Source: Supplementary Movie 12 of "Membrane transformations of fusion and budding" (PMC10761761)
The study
The authors review live super-resolution (STED) imaging of exocytosis and endocytosis, mainly in bovine adrenal chromaffin cells in primary culture, usually stimulated with a 1-s depolarization through a whole-cell pipette. They ask which shapes the plasma membrane takes and what forces and proteins drive the changes.

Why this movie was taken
It belongs to the part on the mechanics of endocytosis and the role of F-actin. Green is PH-G (fluorescently tagged PH domain of phospholipase C delta), which binds PtdIns(4,5)P2 and labels the cytosol-facing leaflet of the plasma membrane. Red is Lifeact-mTFP1, labelling F-actin. Images are a single XZ plane (side view) at the cell-bottom membrane; in this set-up the cytosol is above the green line and a thin layer of bath and the coverslip are below. Panels: green (top), red (middle), merge (bottom). Frame width is about 1.7 µm (printed as "mm", presumably an error). Played in real time; no clock is printed, and the frame interval and time relative to stimulation are not given.

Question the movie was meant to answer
How do the membrane's shape and the nearby F-actin change over time, and how are they arranged relative to each other?

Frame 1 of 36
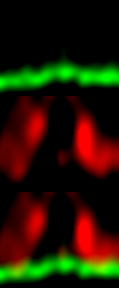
We are looking edge-on at the basal plasma membrane of a chromaffin cell, an adrenal cell that releases hormones by fusing dense-core vesicles with its surface and then recovers membrane by endocytosis. PH-G binds PtdIns(4,5)P2 on the cytosolic leaflet and so traces the membrane profile, while Lifeact reports the cortical F-actin above it. To bud inward, a flat membrane has to be bent against its tension and the cell's turgor. Earlier work on these cells implicates F-actin together with dynamin in pulling the membrane into a Λ-shaped profile; dynamin then constricts the base into an Ω and cuts it free (PMC9237132). The movie asks whether actin is in the right place, at the right time, to do that pulling.

For now the membrane is continuous and nearly flat, rising only into a shallow dome of about 90 nm with a faint PH-G wisp pointing into the cytosol. That wisp may be the start of a pulled tip or a thin tubule; one frame cannot decide. Dense F-actin stands on either side, enclosing an actin-poor pocket above the dome, where a granule or other organelle could sit unlabelled. One small, weak F-actin patch touches the dome where the wisp emerges, a plausible attachment point, though overlap alone does not show force, and the axial resolution reported for such imaging is only 150–200 nm.

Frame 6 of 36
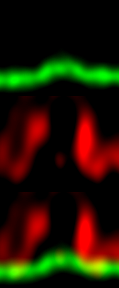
The basal membrane is beginning to bend into the cytosol. The shallow dome becomes a clearer, smoother arch, its crest rising by some tens of nanometres while the membrane on either side stays at about the same level, so this is local bending rather than focus drift. Growth argues against the late collapse of a fused granule, in which the profile should flatten, though a passive undulation is still possible at this height.

The small F-actin patch persists above the crest and scarcely moves. The membrane rises into it, so their overlap increases without visible actin accumulation. Filaments there could be anchoring or pulling the crest, probably with few filaments or little new assembly, but the patch does not travel inward with a tip. The flanking F-actin still reaches the membrane beside the arch, while its outer part on one side thins.

The wisp in the first frame did not persist at its original place, so it was probably not a stable tubule or pulled tip.

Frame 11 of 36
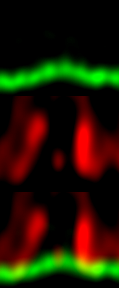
F-actin is now building up at the crest while the membrane's inward bending stalls. The small patch first dims slightly, then grows brighter and longer over the second half of the interval, still overlapping the crest. The outer actin beside one flank thins meanwhile, so this is not a general rise in Lifeact signal. Local polymerization or recruitment of filaments probably feeds the patch, though filaments drifting into this thin optical plane could look the same.

The arch gains no height; its shoulders slope more gently, giving a broad, low rise. The earlier bending therefore has not yet become a committed bud: tension may be balancing whatever pulls or supports the crest. If the patch is a pulling site, it is strengthening before any pointed Λ profile appears.

Faint PH-G wisps reappear above the crest but change from frame to frame, so they do not establish a tubule. The dense flanking actin still meets the membrane on both sides.

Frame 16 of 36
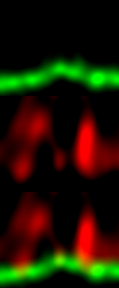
The membrane is concentrating its bend into a narrower peak, and the crest actin is becoming linked to the surrounding cortex. The broad rise sharpens into a blunt, tent-like profile with a tighter hollow beneath it. Measured from its flanks, the arch grows by about 25–40 nm, but its crest hardly moves; the flanks settle toward the coverslip instead. This is therefore only weak evidence of an inward pull on the tip. The brightest PH-G spot on the crest first lies to one side of the actin patch, and only in the latest frame does the apex coincide with it, so this alignment still needs to persist.

The patch brightens a little further and then falls back, without moving inward. Meanwhile a faint F-actin strand appears between it and the upper part of one flanking bundle, while that bundle opens a gap lower down. Filaments anchored in the cortex could transmit a pull through such a link, which fits an early Λ better than a free-standing patch did. Rearranged filaments entering the optical plane could look similar, however. The profile's base remains wide, with no sign of constriction into an Ω.

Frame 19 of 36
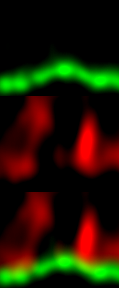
The membrane keeps its inward bend while the crest actin weakens and changes its neighbour. The tent-like peak relaxes into a rounder, broader arch of about the same height, so the sharpening in the previous note was transient and not an established Λ. The faint strand joining the crest patch to the thinner flanking bundle is gone within two frames. Instead, F-actin fills the gap between the patch and the bright bundle on the other side, forming a short bridge just above the membrane. Cortical filaments may be re-linking sideways, although filaments entering the optical plane could look the same.

The patch itself dims to about half by the latest frame. The bright bundle holds its signal, so general bleaching is unlikely; filaments probably disassembled or left the plane. Because the arch does not sink as the patch fades, its height does not follow the visible F-actin there immediately. A few remaining filaments, the new side bridge, other curvature-supporting proteins or slow membrane relaxation could hold it. The thinner flank's actin foot meanwhile spreads along the membrane, suggesting cortical remodelling beside the arch. PH-G brightens at the crest, but similar spots flicker elsewhere, so this is not evidence of PtdIns(4,5)P2 enrichment.

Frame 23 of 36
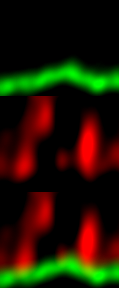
The membrane shifts its bend sideways without deepening it, while F-actin returns near the crest and joins the bright flanking bundle. The rounded arch becomes a lopsided peak: over successive frames the apex moves toward the brighter bundle, leaving a long slope behind and a shorter, steeper one facing that bundle. The arch loses about 20 nm relative to its flanks, so this is redistributed curvature rather than progress toward a deeper Λ or Ω. A thin PH-G wisp on the opposite shoulder persists from the previous frame at the start of the interval and then disappears; it stands away from the patch, so visible F-actin does not explain it.

The patch brightens again, so its dimming in the previous note was a temporary fluctuation, probably from filament turnover or movement through the optical plane. Its bridge to the bright bundle strengthens until the two nearly merge, and the patch moves a few tens of nanometres that way. It follows the apex only partly and now overlaps the slope beside it. A sideways pull through this bridge could explain the shift better than the patch alone, but uneven membrane relaxation could too.

The thinner flank's foot draws back into a compact column and its lower gap fills in, so its spread along the membrane was also reversible.

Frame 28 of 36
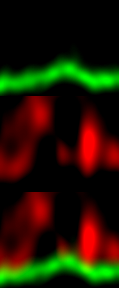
The crest actin steps inward while the membrane's tip is unstable. The apex swings back under the actin patch almost at once, so the sideways shift in the previous note was a fluctuation rather than lasting redistribution. Then, within one or two frames, the patch dims, reappears roughly 80–100 nm deeper in the cytosol and recovers its brightness. The original patch may have moved, or newer filaments may have replaced it. The arch sinks by about 35 nm as the patch dims and recovers with it, a paired dip that suggests coupling, unlike the earlier fading that left the arch standing. One dip is not proof.

As the patch reaches its deeper place, a narrow PH-G spike about 100 nm tall rises through it, then gives way to a rounded arch with a faint wisp on its shoulder. Short-lived spikes like this are known at growing Λ tips in these cells and were read as signs of a varying pull (PMC9237132). PH-G also turns patchy along the membrane at that moment, so noise remains possible. No constricting Ω follows, and the arch ends no higher than its earlier maximum.

The thinner flanking actin moves its foot away from the arch and dims, while the column opens into a loop around an actin-poor centre, perhaps an unlabelled organelle. The arch survives this retreat, so that foot's close contact is not needed to hold it.

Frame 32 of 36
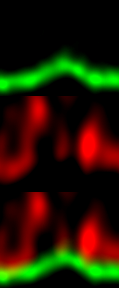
The crest actin now extends into the cytosol and the membrane rises with it. The small, slanted patch, briefly joined by a faint strand to the thinner flanking bundle, becomes a taller, nearly upright column, while its lower end shifts inward by some 60 nm. Faint F-actin also appears deeper in the pocket, above the column. The rounded arch becomes tent-like and gains about 40 nm over its flanks, with the apex close to the column's base and a faint PH-G wisp at the tip.

This is the best match so far to filaments pulling on an early Λ, because actin and membrane change together and in the same direction. The arch, now about 210 nm high over a base of roughly 800 nm, stands clearly above any earlier peak. It passes the height-to-base ratio of 0.2 that earlier work used to call a profile Λ (PMC9237132). The flanks rise much less than the crest, so a shift of the whole field cannot explain it. Probably filaments are growing or being aligned toward the deeper cortex. The patch had already stepped inward before this rise, an order that fits actin leading, though the membrane and actin could still respond to a common cause.

The thinner flanking actin regains signal and closes into a distinct U with its foot still on the membrane, so its dimming was temporary. The arch's base stays wide, with no Ω constriction.

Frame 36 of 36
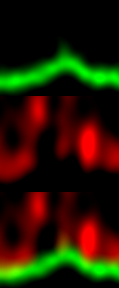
The arch reaches its greatest height while the crest actin forms a continuous link to the deeper cortex. The short column and the faint F-actin above it join early in the interval and stay joined, and the column's brightest part moves inward by another 70–90 nm with its lower end still on the apex. Over the same frames the arch grows from about 210 to nearly 250 nm, peaking two frames before the end, with its base unchanged. Tip and filament moving inward together over a fixed base is what was reported for growing Λ profiles in these cells (PMC9237132). The connection also outlasts the first side strand, so filaments could plausibly transmit the pull, probably through new assembly or alignment into the optical plane.

In the last two frames the arch settles by about 30 nm, and in the very last one the membrane sends a narrow PH-G spike up along the column, overlapping its base and standing 80–90 nm above the shoulders. That suggests a small pulled tip or thin tubule as the profile below relaxes, rather than lifting of the whole arch. A similar spike shrank earlier, and this one has no later frame to confirm it.

The flanking actin stays on the membrane beside the arch, where it could help keep the base from widening. The base shows no Ω constriction or scission: the movie supports actin positioned to pull an early Λ, without proving force.

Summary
A chromaffin cell recovers membrane after secretion by bending its plasma membrane inward. Earlier work on these cells assigns the pulling to F-actin and dynamin, and the later constriction of the base to dynamin (PMC9237132). Here the basal membrane, traced by PH-G, deepens from a shallow dome into a tent-like, early Λ. Times are frame numbers because the interval is unknown. The dome (about 90 nm high) becomes an arch by frame 6 (135 nm), stalls by 11, sharpens by 16 and rounds off by 19. It then wanders and dips until about 27. From 29 to 34 it rises from 170 to nearly 250 nm, then settles to about 220 nm by 36. The crest thus ends roughly 130 nm higher relative to its flanks (160 nm at its peak), if axial and lateral scales match.

A small F-actin patch stays at or near the crest throughout. It brightens by 11, dims by 19 and returns by 23, linking sideways first to one flanking bundle and then to the other. From 25 to 34 it moves inward by more than 200 nm and lengthens into a column joined to deeper actin from 33 onward. Denser flanking actin keeps reaching the membrane beside the arch while remodelling. No Ω or scission appears.

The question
The movie answers the question partly. The arrangement is clear: F-actin sits on the cytosolic side, with a weak patch at or near the apex and dense bundles beside the arch (frames 1, 11, 28 and 36). The membrane grows from shallow dome to early Λ over a wide base, but in fits and starts.

The timing is suggestive. The patch steps inward at 26–29, mostly before the arch's main rise at 30–34, and the two then advance together; at 26 both dip and recover. Frame 19 weakens a simple link, because the arch persists as the patch dims, and patch brightness follows arch height poorly before frame 25. Actin is therefore placed to pull, and moves as a pulling filament should, but force, causality and timing relative to stimulation remain untested, and one plane misses actin outside it.

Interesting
1. The arch keeps its height when the crest patch dims at frame 19, yet sinks when it dims at 26. Its curvature may be held by sparse filaments, the side bridge to the bright bundle present at both times, curvature-binding proteins or slow relaxation. The observations are fairly secure, the cause unknown. Latrunculin or cytochalasin given beforehand reduces the number of new Λ profiles (PMC9237132); adding it acutely to a standing arch would test whether actin is also needed to hold one.

2. Narrow PH-G spikes or wisps come and go at or beside the apex (frames 1, 15, 19–20, 27 and 36), the clearest at 27 and 36 along the actin. They could be pulled tips or thin tubules that fail without stable attachment. Similar 100–500 nm protrusions appeared in about half of Flat→Λ events in these cells (PMC9237132), which makes noise a less likely explanation. Confidence is moderate, because most last one frame and some stand away from visible actin. Faster imaging with a second membrane label could confirm them, and actin or formin inhibition should reduce them if they are pulled.

3. The flanking actin meets the membrane near the arch's shoulders, and one side opens into a loop around an actin-poor centre (frames 28 and 36). F-actin surrounded the base of every Λ examined in three dimensions in these cells and was proposed to keep it from widening (PMC9237132), so the feet may do the same here. The loop may enclose an organelle. The position is moderately certain, both functions speculative in this movie. Locally cutting one bundle by laser, and labelling granules, would test them.

